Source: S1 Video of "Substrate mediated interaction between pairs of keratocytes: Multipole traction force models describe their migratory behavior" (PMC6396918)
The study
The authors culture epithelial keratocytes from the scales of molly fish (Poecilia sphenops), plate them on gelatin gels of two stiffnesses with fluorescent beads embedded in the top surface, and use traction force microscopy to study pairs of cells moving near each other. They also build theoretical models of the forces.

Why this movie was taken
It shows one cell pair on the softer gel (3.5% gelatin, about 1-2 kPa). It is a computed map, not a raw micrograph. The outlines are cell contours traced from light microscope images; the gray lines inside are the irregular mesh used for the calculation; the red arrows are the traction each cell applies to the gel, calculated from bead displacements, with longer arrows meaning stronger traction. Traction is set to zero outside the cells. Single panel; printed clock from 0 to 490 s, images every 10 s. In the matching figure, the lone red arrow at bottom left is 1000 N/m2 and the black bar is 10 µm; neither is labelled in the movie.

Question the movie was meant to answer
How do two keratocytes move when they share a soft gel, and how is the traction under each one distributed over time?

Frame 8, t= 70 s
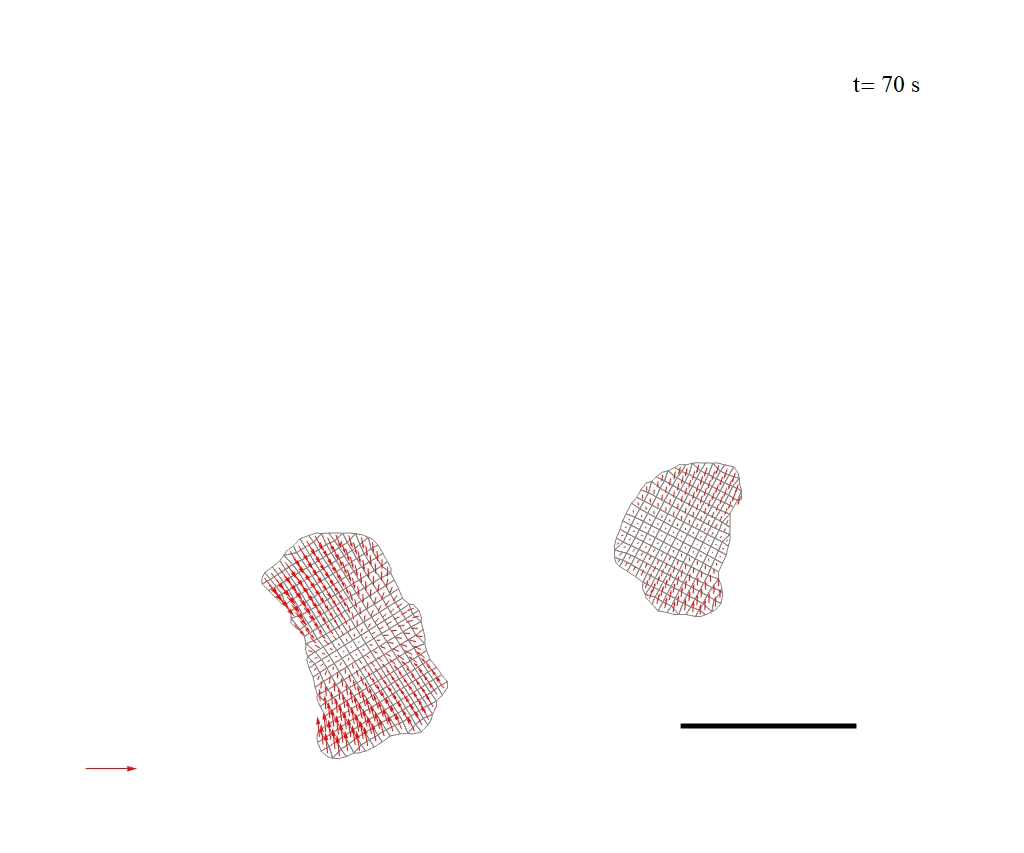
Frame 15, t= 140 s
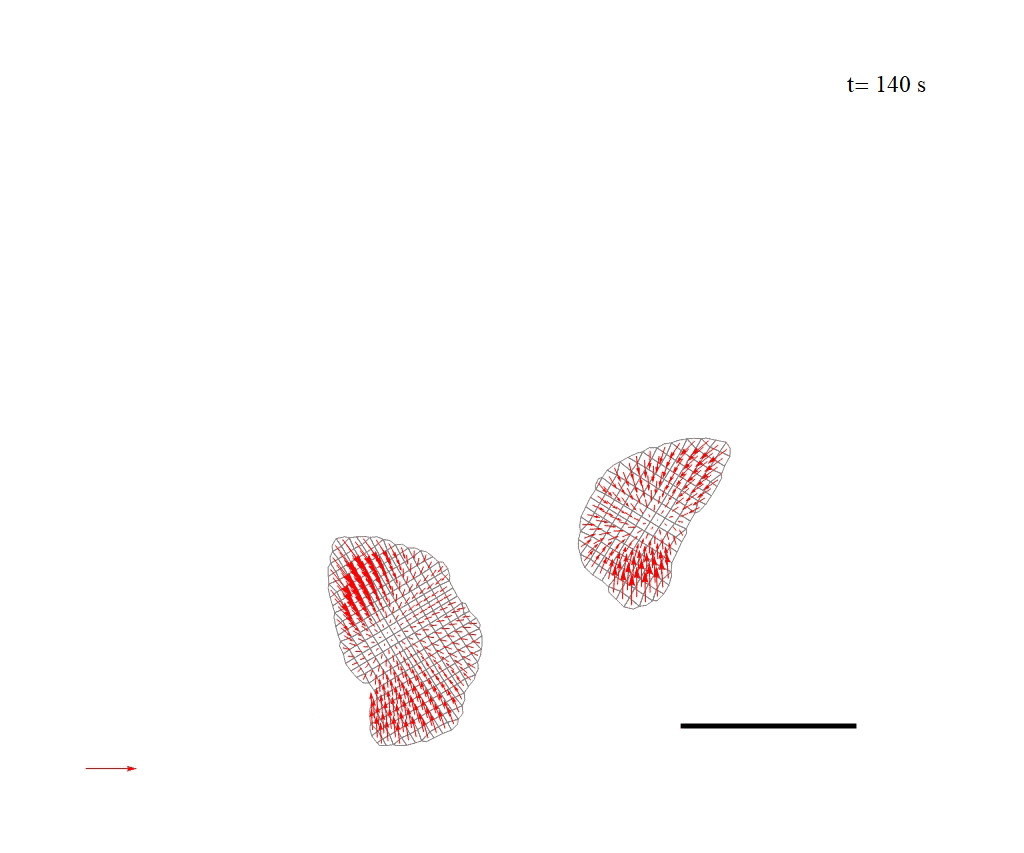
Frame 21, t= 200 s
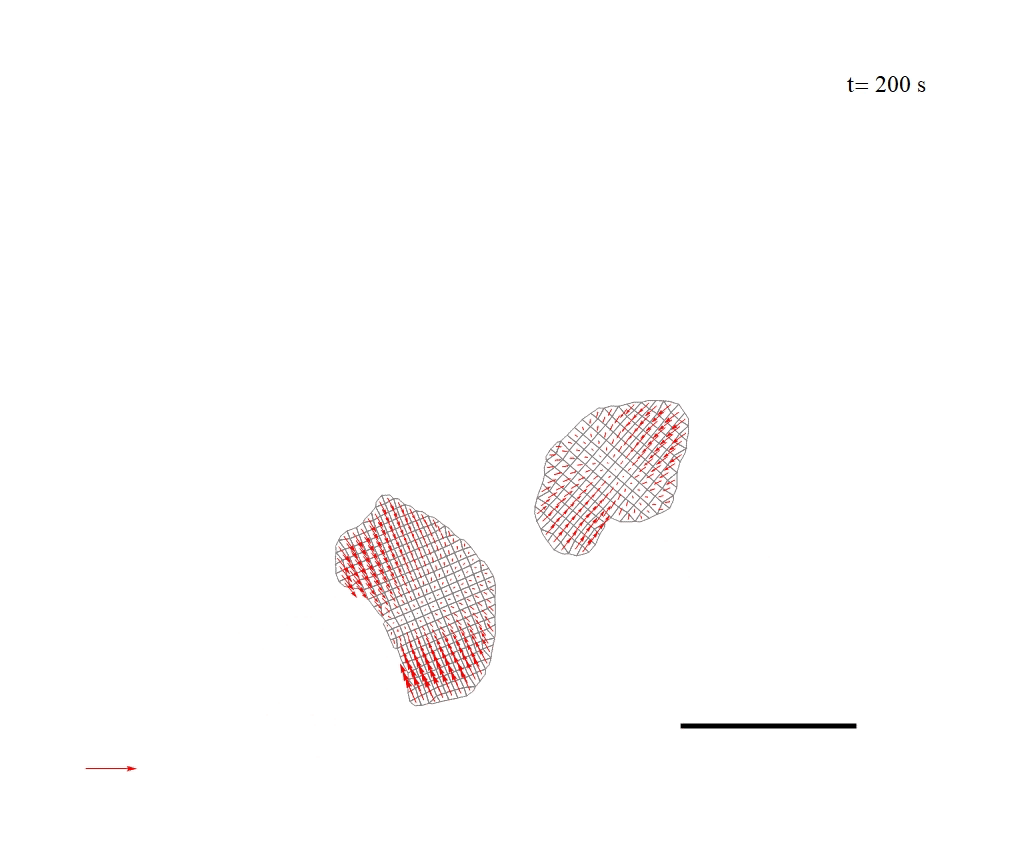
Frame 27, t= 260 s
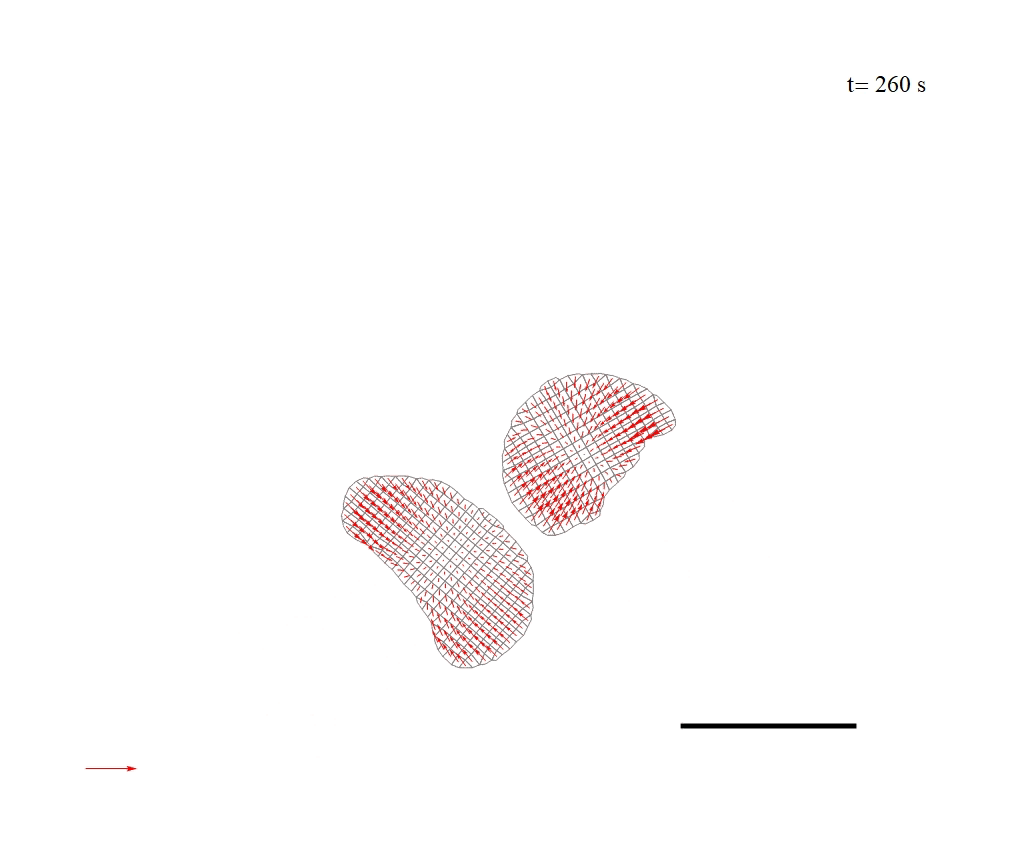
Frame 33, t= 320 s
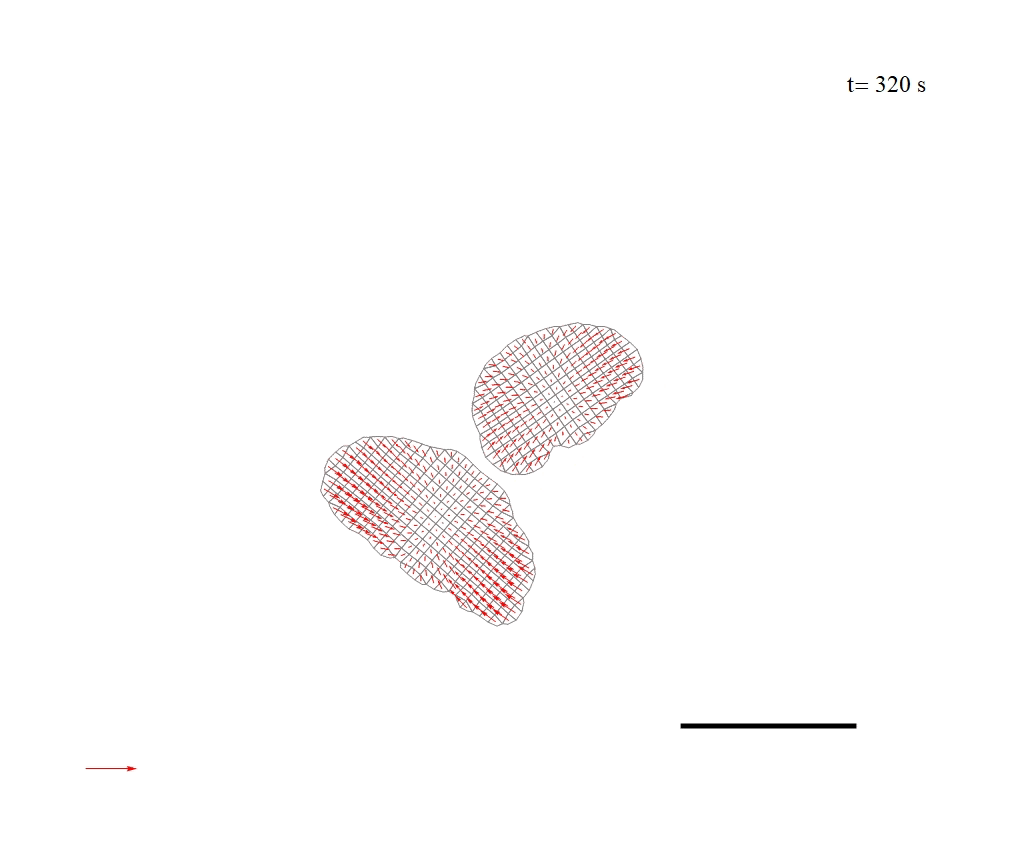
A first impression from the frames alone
Both cells' tractions jump in the same 10 s image, with the peaks moved inward from the wing edges. Seen: wing traction rises together in both cells at 120, 280, 370 and 470 s, and falls together at 20, 290 and 480 s. The gap ranges from about 14 µm to under 1 µm, yet no lag is visible. At 120 and especially 280 s the strongest arrows form compact bands inside the outline, with weaker arrows outside them, instead of sitting at the wing edge. In the right cell at 280 s the two bands approach each other from opposite sides, so one sideways offset between the outline and the bead image cannot explain both. Inference: a shared focus, reference-image or regularization error is the likeliest cause, because the link does not depend on distance. The inward-moved peaks are an extra feature that a simple scaling error would not produce. Less likely alternatives are brief contractions of the cell centre in both cells, or both cells answering a common disturbance of the gel.

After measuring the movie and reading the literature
Two cells' force jumps look like shared measurement error
In three filmed pairs of crawling fish skin cells, the calculated pulling force tends to rise and fall in both cells in the same image, which is more likely a shared error of measurement or calculation than the cells acting together, although the bead images needed to prove it are not available.

The tests that would settle the cause cannot be run: there are no bead images, smoothing values or faster recordings. What follows establishes the pattern; its cause is inferred.

A crawling keratocyte pinches the gel between its two wings. In this movie two such cells approach, turn and separate, and their calculated pulls tend to change together. Step-to-step changes correlate at r=0.82 with no lag, agree in sign in 38 of 49 steps, and still correlate at 0.65 without the named events. The 280 s surge is a one-image spike, 120 s a lasting step, 470 s small. In 7 of 7 joint rises the strongest traction moved inward in both cells, though slightly in some; in 5 of 7 the map also sharpened in both.

The link appears in 3 of 3 filmed pairs (S2 r=0.78, S3 r=0.70). The rest of the pattern is less uniform: over all pairs, both cells' peaks moved inward in 13 of 15 joint rises, and both maps sharpened in only 8 of 15. In S3 sharpening is not shared at all, and a few rises occur in one cell only. An isolated cell also shows peaks moving inward as traction rises, so that feature does not need a neighbour.

The link does not weaken with distance in the range filmed. That counts against signalling through the gel, but weakly: the authors find bead fields overlapping at tens of micrometres (Fig 1), beyond every gap measured here.

In a toy inversion with constant forces, weakening a shared smoothness penalty raised traction in both cells, more in the weaker one, sharpened the maps and moved peaks inward; simply increasing the forces did not sharpen or shift them. A different penalty did not move the peaks, and the authors' penalty is unknown. The small dipole in Fig 3, read by eye, rises similarly in both cells, hinting at an added field strain. I therefore give a shared measurement or calculation error about 75%, the smoothing version about 45%, and a real joint contraction about 10%.

The paper plots the shared spikes in newtons in Fig 3 and Fig S.2, so they are not a drawing effect; the passages read do not comment on them. Methods work already warns that the best smoothing varies between images and with drift (PMC6345967). The first reader's observation holds; the suspected shared error is the likeliest cause but is not demonstrated. Short traction peaks in these pairs should not be read as cell behaviour without the bead images.

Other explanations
1) Uniform bead-field strain from focus, scale or gel swelling, alone: for, similar rise of the small dipole in both cells (Fig 3; toy); against, does not sharpen maps or move peaks inward in the toy. About 15% alone; included in the 75%.
2) Rigid shift or outline offset: toy shifts of 0.05-0.1 µm and a 1 µm offset barely change traction; a 0.3 µm shift in the first, noise-dominated toy did raise it, so larger shifts are not excluded. About 5%; included in the 75%.
3) Bead noise at fixed smoothing: negligible at 0.15 µm, but 0.2 µm noise tripled traction in the weakly smoothed toy. Possible trigger; included in the 75%.
4) A real force change in one cell that alters a smoothing value chosen for the whole image, so the other cell's map changes too: untested, about 7%.
5) Real simultaneous contraction to a common disturbance: lag-free and distance-independent too, not excluded. In the toy, stronger forces placed further inward moved peaks 0.85 to 0.74 in the large cell, 0.91 to 0.89 in the small one, without sharpening. About 10%.
6) Signalling between cells through the gel: no distance effect seen, but the authors' own range of overlapping fields (about 45-65 µm, Fig 1C) exceeds all gaps measured here, and 10 s images cannot resolve an elastic lag; weakened, not excluded. About 7%.
7) Drawing artefact: Fig 3 shows the shared spikes in newtons; about 1%.

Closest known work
Nearest, opened in part: PMC6345967 (Huang 2019). It states that the optimal smoothing parameter varies among images of a sequence, also with noise from drift or bleaching. Same: the general fault proposed here. Differs: one beating heart cell, no shared jumps in two cells. PMC5325618 (opened in part): traction peaks typically overestimated by 50% or more even without noise; not time series of pairs. PMC12251289 (search only): results depend critically on smoothing choice. PMC4046928 (search only): traction method for several cells. What is left: only the example itself, shared jumps in 3 of 3 keratocyte pairs plotted but not discussed in the source; the likely cause is a known kind of error.

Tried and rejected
Lags of -40 to +40 s: no delayed peak in S1 or S2; S3 shows scattered values at other lags (r=0.50, -0.67, 0.61) on few points and is not informative. Splitting by gap and removing events did not abolish the link. The same-sign fraction for S3 in a check (0.48) counted unusable frames; the corrected count is 14 of 21. Mean ink depth was a weak measure and was replaced by position along the long axis. First toy was noise-dominated. A magnitude-penalty toy gave more traction and concentration but no inward shift; only the smoothness-penalty toy gave all three, so the match depends on the penalty chosen. Fig 3 values are eye readings.

